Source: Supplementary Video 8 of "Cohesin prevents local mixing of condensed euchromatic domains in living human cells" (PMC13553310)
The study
The authors track single nucleosomes in living human cells and use super-resolution microscopy to ask how the cohesin complex affects the organization and motion of euchromatin.

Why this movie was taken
It illustrates dual-color imaging used to follow two nearby nucleosomes at once. The cells are HCT116 expressing HaloTag-fused histone H3.3 (a variant used to label euchromatin), labeled with two photoactivatable dyes. One nucleus is shown in two simultaneously recorded channels: PA-JF549 left, PA-JF646 right. Grey dots are single labeled nucleosomes; magenta circles mark tracked dots. The white square marks a region enlarged in each top-right inset, containing an example pair, one dot per color, chosen for an average separation below 150 nm. Red lines are the trajectories of that pair. Oblique illumination, 50 ms per frame, pixel size 65 nm; the printed clock runs from 0.00 to 3.15 s. Scale bars 5 µm, insets 1 µm. The caption does not state a drug treatment for this cell.

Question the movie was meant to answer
Can two neighbouring nucleosomes be followed together in a living nucleus, and how does each move over time relative to the other?

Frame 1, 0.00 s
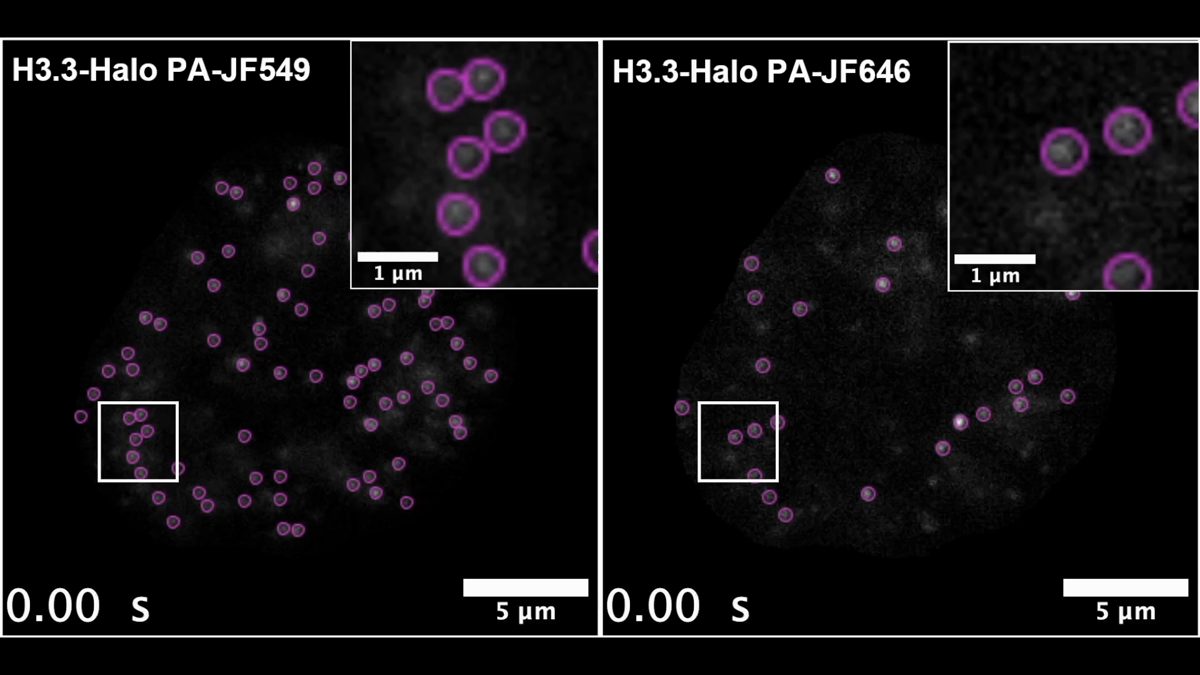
The system is interphase chromatin in a living HCT116 nucleus, viewed one nucleosome at a time. Each tracked dot is a nucleosome carrying HaloTag-fused H3.3, a variant that in other work is deposited outside replication and enriched at transcription sites and regulatory elements [PMC8110306], so the dots should mainly sample euchromatin. Nucleosomes are held on a continuous DNA fibre, so they jiggle thermally but cannot diffuse away. Neighbouring contacts, cohesin-held loops and nuclear structures are thought to restrain that jiggling; in other work chromatin moved more after cohesin loss [PMC7898662].

Two dots close in space may sit on the same fibre, in the same compact domain, or on separate fibres that happen to touch. The experiment asks whether such neighbours move together, as a coherent domain would, or slide past each other, as in a more liquid-like one.

At 0.00 s, tracked nucleosomes are scattered through the optical section, about three times more in PA-JF549 than in PA-JF646. This probably reflects labelling and activation rather than two kinds of chromatin. A couple of micrometres inside the nuclear edge, in the boxed region, one nucleosome of each color lies within about 0.1 µm of the other and is probably the chosen pair, although no trajectories are drawn yet. A single frame shows proximity but cannot reveal mobility or physical linkage.

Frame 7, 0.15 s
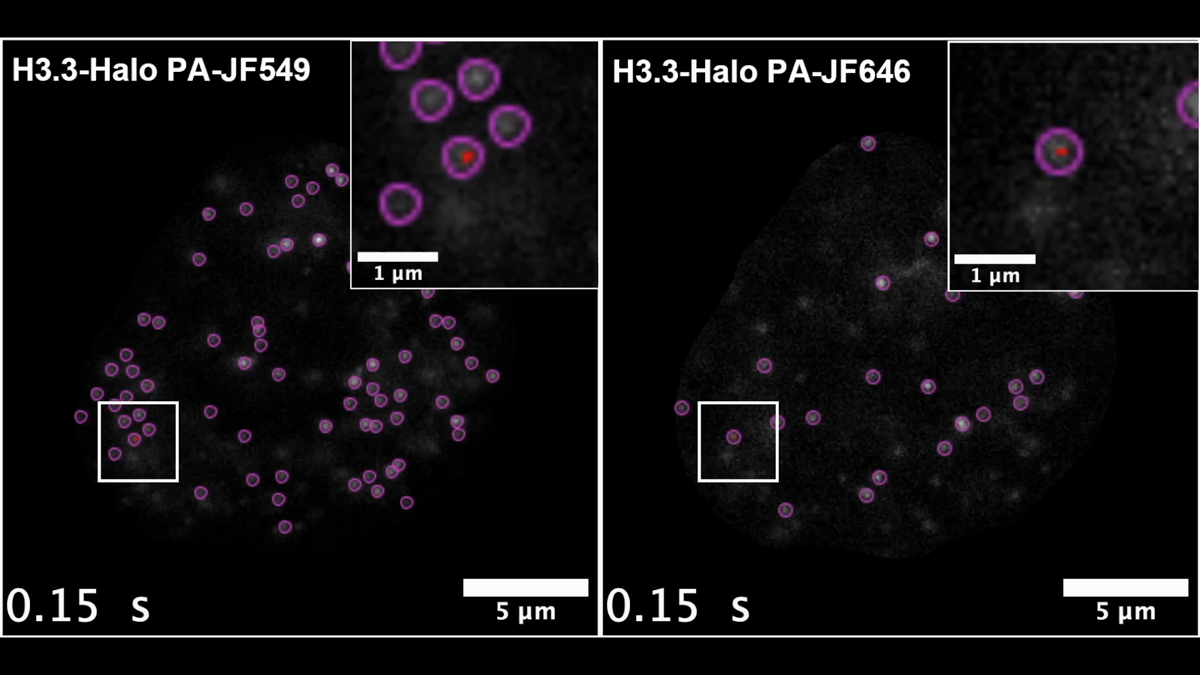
Both members of the pair now jiggle in place, as expected for nucleosomes tethered to a chromatin fibre. The trajectories begin at 0.05 s on the two neighbouring dots in the boxed region, confirming them as the chosen pair. After three 50 ms steps, each path is still a compact knot, roughly 0.1–0.2 µm across, with no sustained travel. Thermal kicks probably drive these steps, while the fibre and its surroundings hold each nucleosome back. A freely diffusing protein would typically cross micrometres in this time. The two remain about 0.1–0.2 µm apart, but so few steps cannot separate shared motion from independent jiggling within the same small space.

Around them, many nucleosomes keep their places while others vanish or appear between exposures, including the pair's PA-JF646 neighbour, lost by 0.05 s. Dye blinking, bleaching, new activation or movement through focus explains this turnover better than histone eviction and reassembly, so a lost dot does not mean a lost nucleosome.

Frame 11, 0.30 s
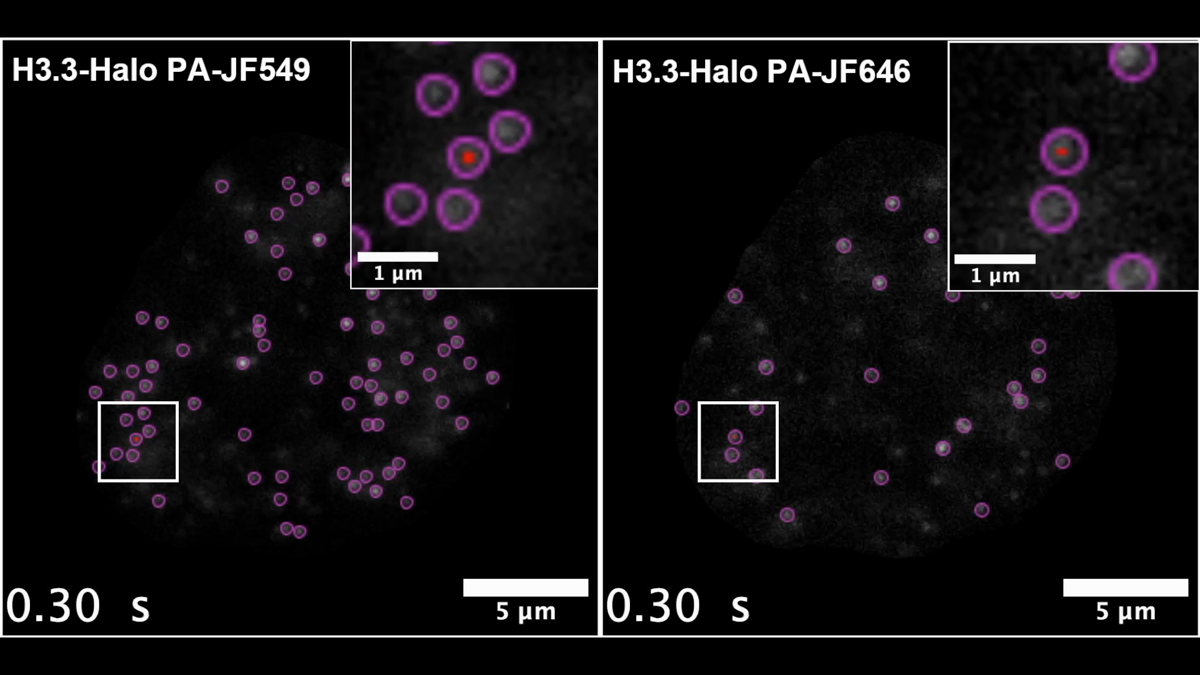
The chosen pair stays caged: six 50 ms steps have now accumulated, yet each path is still a knot of about 0.1–0.2 µm. Unhindered diffusion would spread with time, so the absence of clear growth supports tethering by the fibre and its surroundings. Both nucleosomes end roughly 60 nm over in the same direction, the PA-JF646 member by 0.20 s and the PA-JF549 member by 0.30 s, after a brief sideways flick at 0.25 s. A shared drift of their domain could do this, but so could independent jiggling, since the shift is only about one camera pixel.

About 0.7 µm away, a PA-JF549 nucleosome tracked until 0.05 s is redetected at 0.20 s, and a dot becomes detectable at nearly the same place in PA-JF646 at 0.25 s, where faint haze lay before. These could be two neighbouring nucleosomes, or one nucleosome carrying both dyes, since each holds two H3 copies. That ambiguity also applies to the chosen pair. Blinking or movement into focus could explain the gap and the new dot.

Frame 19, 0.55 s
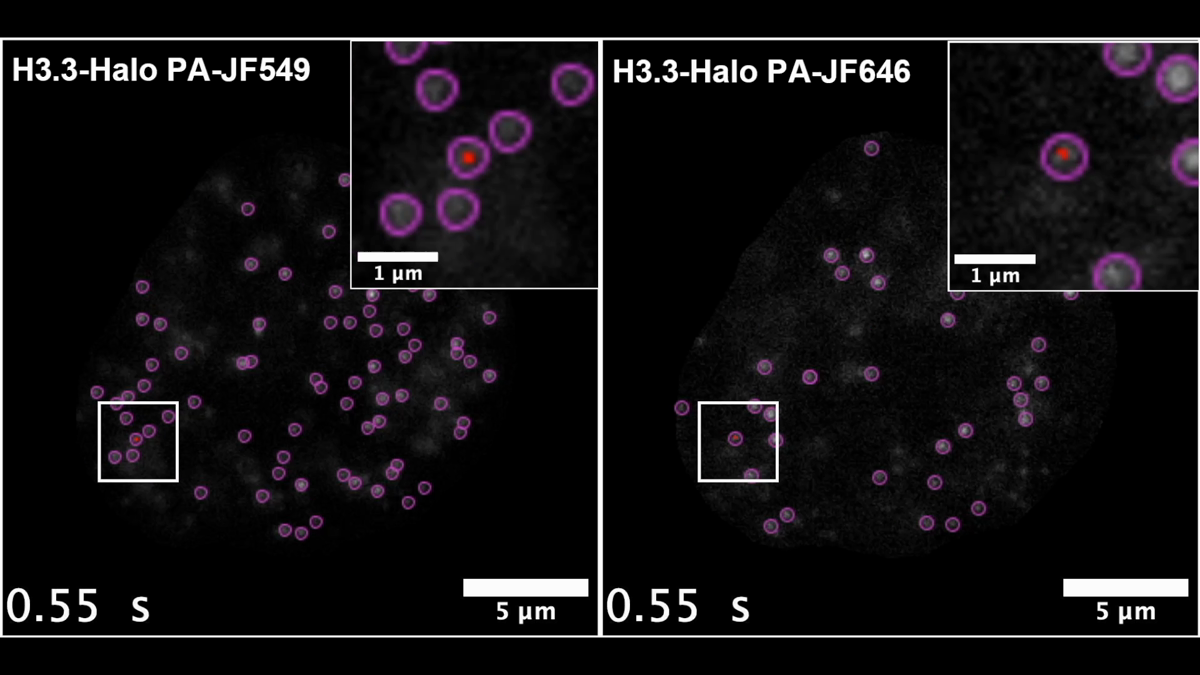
The chosen pair remains caged through eleven 50 ms steps, but its small moves do not match. The PA-JF549 nucleosome shifts sideways by about 50 nm at 0.45 s and returns by 0.50 s. The PA-JF646 member instead shifts about 70 nm in a roughly perpendicular direction at 0.50 s and is still there at 0.55 s. Another PA-JF549 nucleosome, about 0.6 µm away, briefly approaches the pair at 0.45 s, so whole-nucleus drift cannot explain all of this. The earlier hint of shared drift is therefore not strengthened. Independent thermal jiggling within overlapping space is plausible, though each step is close to one camera pixel and localization error could contribute.

At the second two-color site, PA-JF646 is lost by 0.40 s while PA-JF549 persists. If one nucleosome carried both dyes, the loss must be blinking or bleaching, because defocus would dim both. If there were two, one may have left focus.

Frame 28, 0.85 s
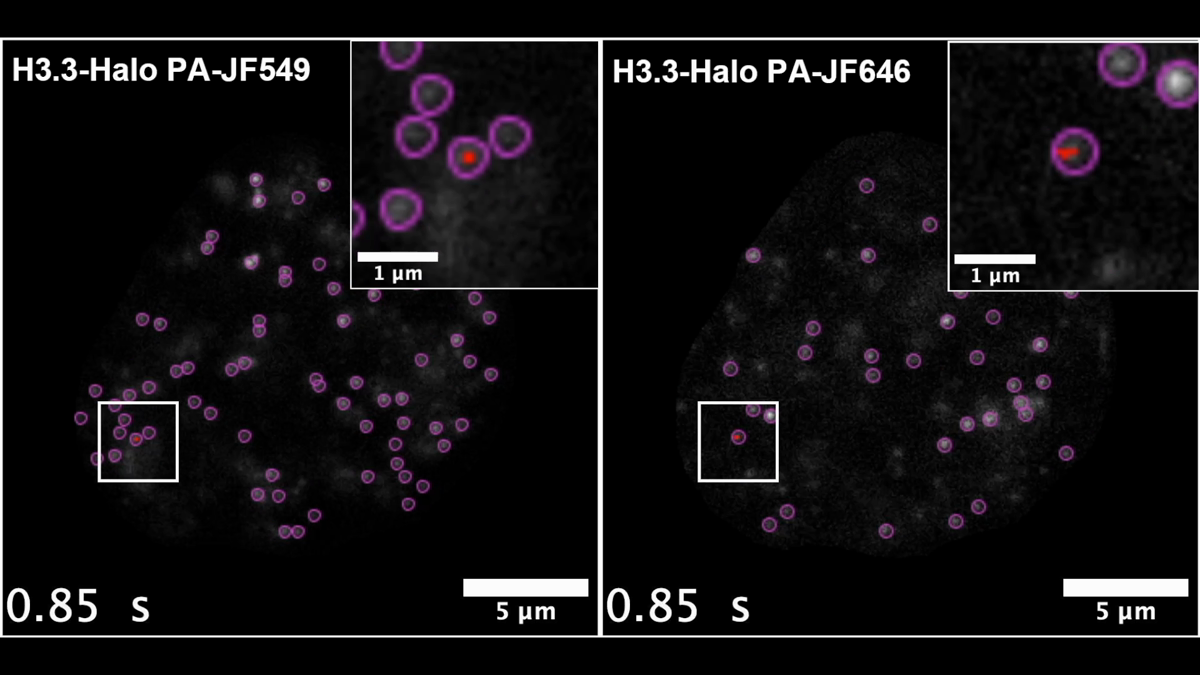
The chosen pair begins to show relative motion, though both nucleosomes stay confined. The PA-JF646 member shifts by about one camera pixel toward the nuclear interior at 0.60 s, undoing its earlier along-edge move, holds there through 0.80 s, then moves a similar distance inward at 0.85 s. The PA-JF549 member makes one small excursion at 0.70 s, returns by 0.75 s, and ends where it began. One partner has therefore moved about 0.14 µm relative to the other, from its edgeward to its interior side, and the PA-JF646 path becomes elongated, while their separation only rises from under 0.1 µm to about 0.1 µm.

Whole-nucleus or rigid-domain drift should carry both along, so the two probably occupy chromatin segments that can flex locally past each other. Two dyes on one nucleosome should stay together, so that possibility weakens for this pair, although such small steps limit the inference. Nothing here distinguishes passive thermal motion from active pulling.

A PA-JF549 neighbour about 0.7 µm away jiggles by about 0.1 µm before detection is lost at 0.85 s.

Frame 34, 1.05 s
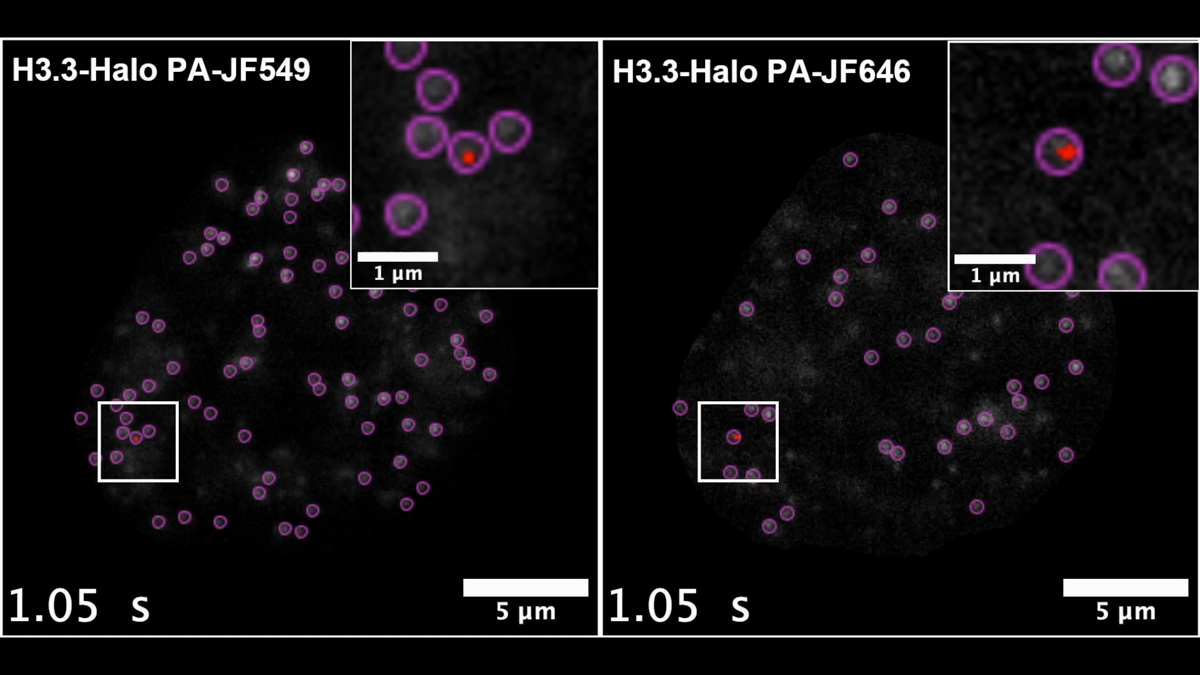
The PA-JF646 nucleosome reverses, so its earlier shift toward the nuclear interior now looks like an excursion within its confinement rather than sustained travel. Between 0.85 and 1.05 s it moves back in small steps, about 0.2 µm net toward the nuclear edge, with a brief perpendicular swing at 0.95 s. It passes its PA-JF549 partner and ends roughly 0.1 µm away on the opposite side. The partner shifts only about one pixel, at 0.95 s, and stays there.

This relative motion further weakens the idea of one nucleosome carrying both dyes, and of a rigid shared domain. A PA-JF549 neighbour about 0.7 µm away jumps toward the interior at 1.00 s, while the PA-JF646 member goes the other way, so drift of the whole region cannot explain the reversal. Thermal jiggling of flexible, tethered chromatin is probably enough, with no steady pull needed, but brief active forces are not excluded.

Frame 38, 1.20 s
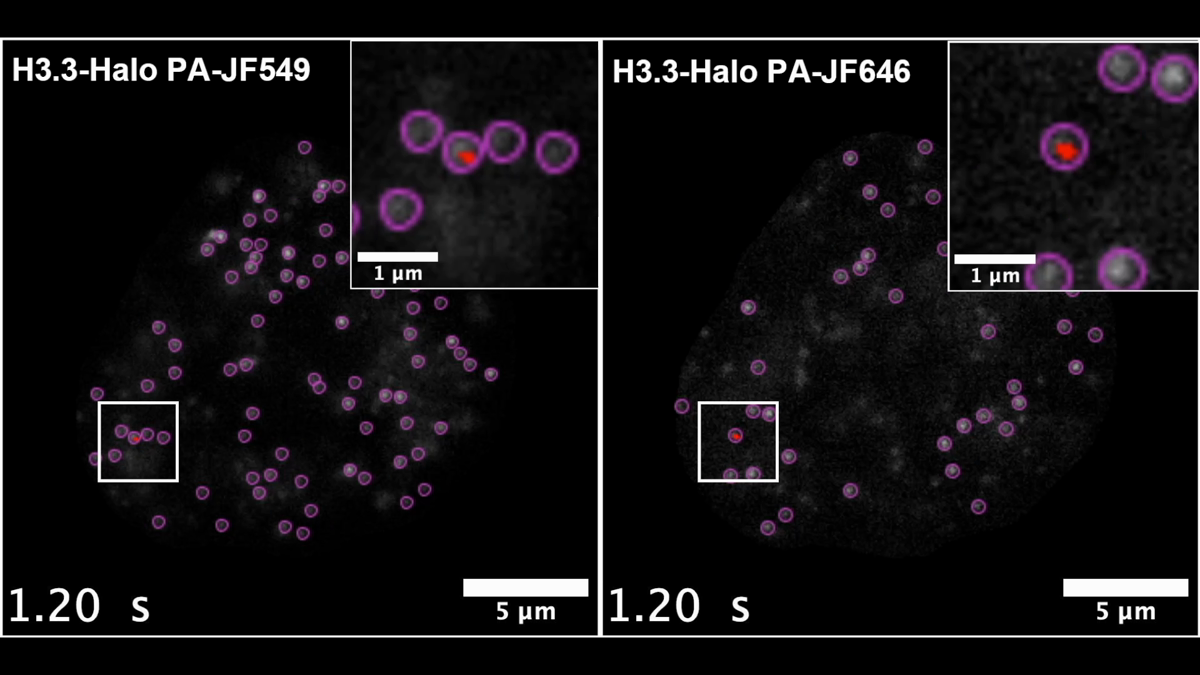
The two tethered nucleosomes move opposite ways at the end of this interval, so neither keeps a fixed position relative to its partner. The PA-JF646 member flexes back and forth: about one pixel inward at 1.10 s, back toward the nuclear edge with a small perpendicular shift at 1.15 s, then inward again at 1.20 s. The PA-JF549 member stays put until 1.20 s, then steps about 60 nm toward the edge, opposite to its partner. Separation opens to about 0.15 µm at 1.15 s and falls to about 0.1 µm at 1.20 s, when the two are about level in their distance from the edge. Such reversals fit thermal flexing of loosely coupled chromatin segments within confinement, although these steps are near one pixel. A PA-JF549 neighbour about 0.5 µm away hardly moves at 1.20 s, arguing against drift of the whole region.

A PA-JF646 dot about 1.5 µm away disappears at 1.10 s and returns within about 0.1 µm at 1.20 s. It is probably the same tethered nucleosome after blinking or defocus, supporting the view that a lost dot need not mean a lost nucleosome.

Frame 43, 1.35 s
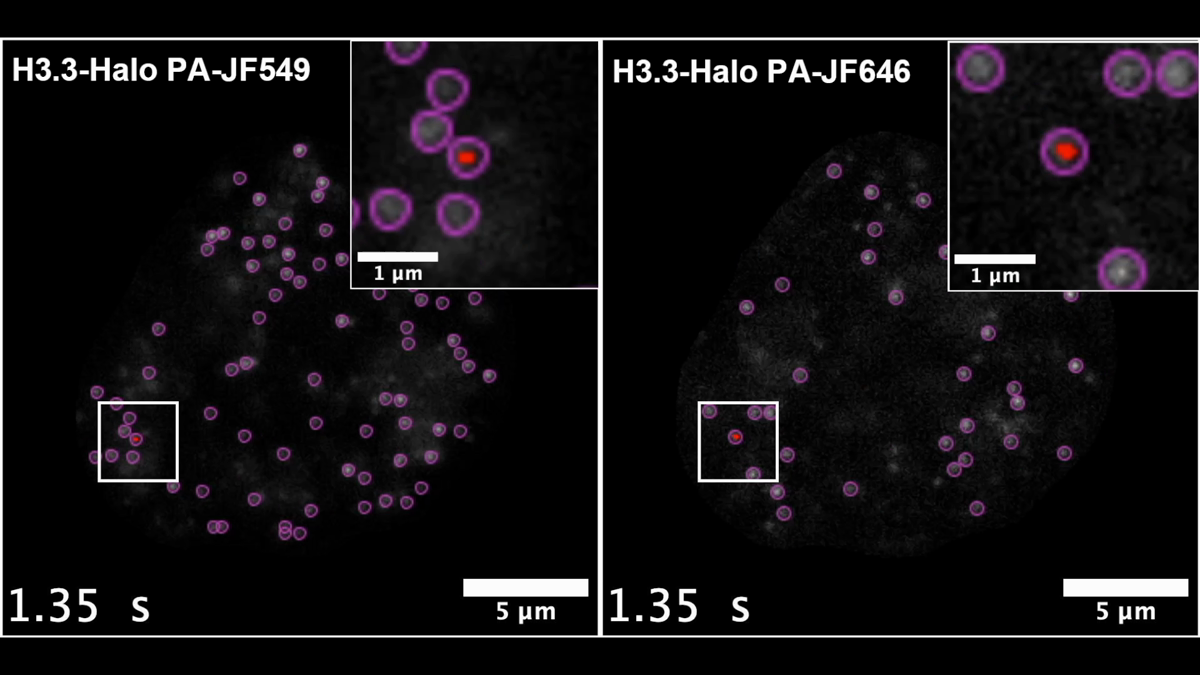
The pair now shows a brief hint of shared motion, then becomes uncoupled again, all within confinement. At 1.25 s both nucleosomes shift about one pixel in the same direction, roughly along the nuclear edge, and both keep that offset through 1.35 s. A PA-JF549 neighbour about 0.5 µm away shifts similarly at 1.25 s, but one a little farther away and a PA-JF646 neighbour about 1.5 µm away do not, so whole-nucleus drift is unlikely. A local chromatin patch may have flexed together, although coincident jiggling remains possible at this step size.

Across that direction, they still move separately: the PA-JF646 nucleosome swings toward the edge at 1.25 s and returns by 1.30 s, while its partner waits until 1.35 s to step about 60 nm inward. They stay about 0.1 µm apart. Weakly coupled, tethered segments would behave this way, sharing some motion without being rigidly joined.

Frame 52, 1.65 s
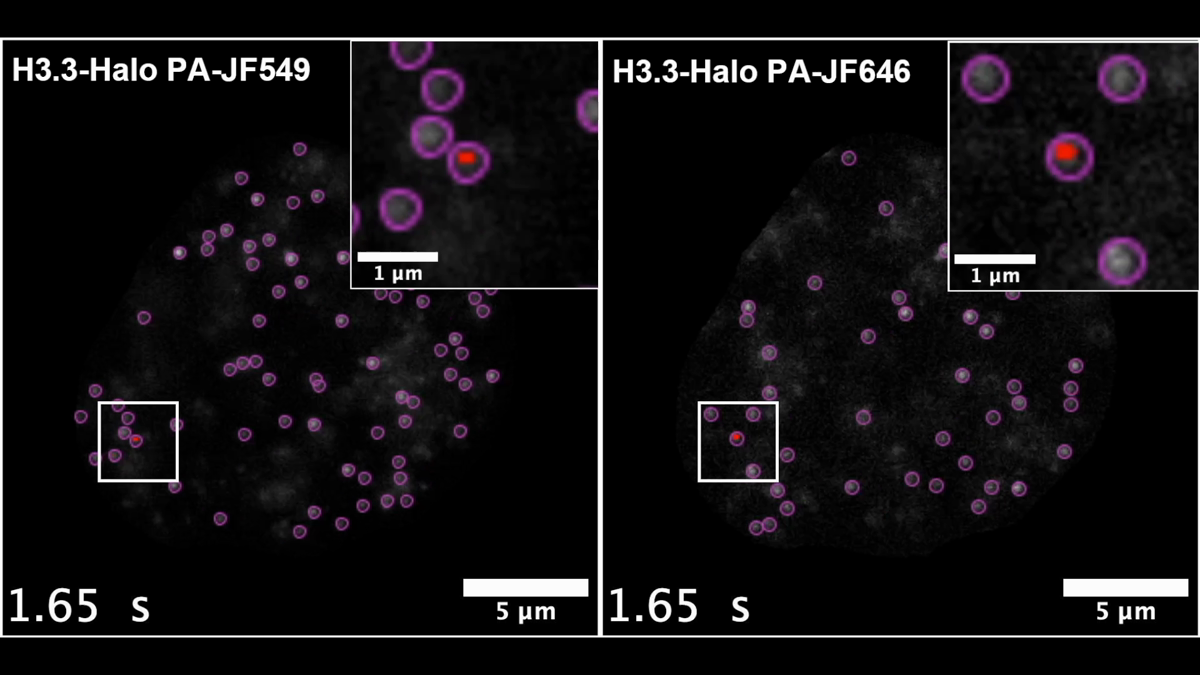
The pair moves together more clearly in this interval, although the coupling is loose. At 1.40 s both nucleosomes shift about one pixel toward the nuclear edge, and by 1.45 s both return, while the nearest PA-JF549 nucleosome does not; one about 0.9 µm away makes a similar brief swing. With no common shift across the nucleus, a local flex of shared chromatin is plausible, though chance agreement remains possible at this step size.

Along the edge, the PA-JF646 member shifts one pixel at 1.40 s and its partner in the same direction only at 1.50 s; both keep the new offset. A PA-JF549 neighbour about 0.5 µm away also shifts this way at 1.40 s, and a PA-JF646 neighbour about 1.5 µm away moves up to 0.2 µm the same way by 1.50 s, then returns by 1.55 s. A chromatin patch may be flexing unevenly, but the apparent lag within the pair rests on single one-pixel steps. From 1.55 s the PA-JF646 member again jiggles inward and back alone.

The two remain about 0.1 µm apart, with net shifts below 0.1 µm in 0.3 s, so tethering still dominates.

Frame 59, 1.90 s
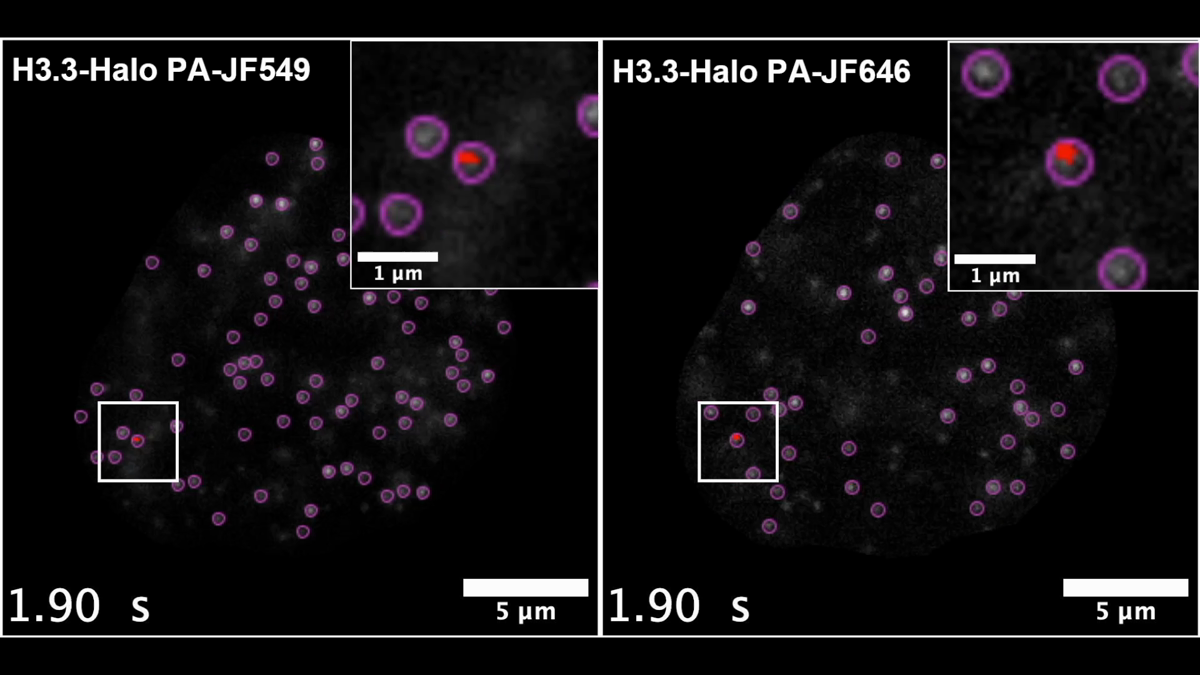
The pair stays caged after 38 steps of 50 ms, with both paths still knots about 0.2 µm across, and its coupling remains brief and partial. At 1.70 s both nucleosomes shift about one camera pixel in the same direction along the nuclear edge. The PA-JF646 member returns by 1.75 s and its partner by 1.80 s, while most neighbours stay put or move the opposite way; one PA-JF549 neighbour about 1 µm away shifts alike before being lost. A local chromatin flex that relaxes segment by segment could do this, but chance agreement is still possible at this step size.

Otherwise they move separately. The PA-JF549 member steps inward at 1.70 s, slips back at 1.85 s and steps inward again at 1.90 s, when PA-JF646 shifts one pixel further along the edge. They end less than 0.1 µm apart, so their separation fluctuates rather than growing steadily, as expected for loosely connected or commonly confined segments.

A PA-JF549 neighbour about 0.6 µm away shifts edgeward at 1.80 s and stays there, showing that the wider region does not move as one rigid block.

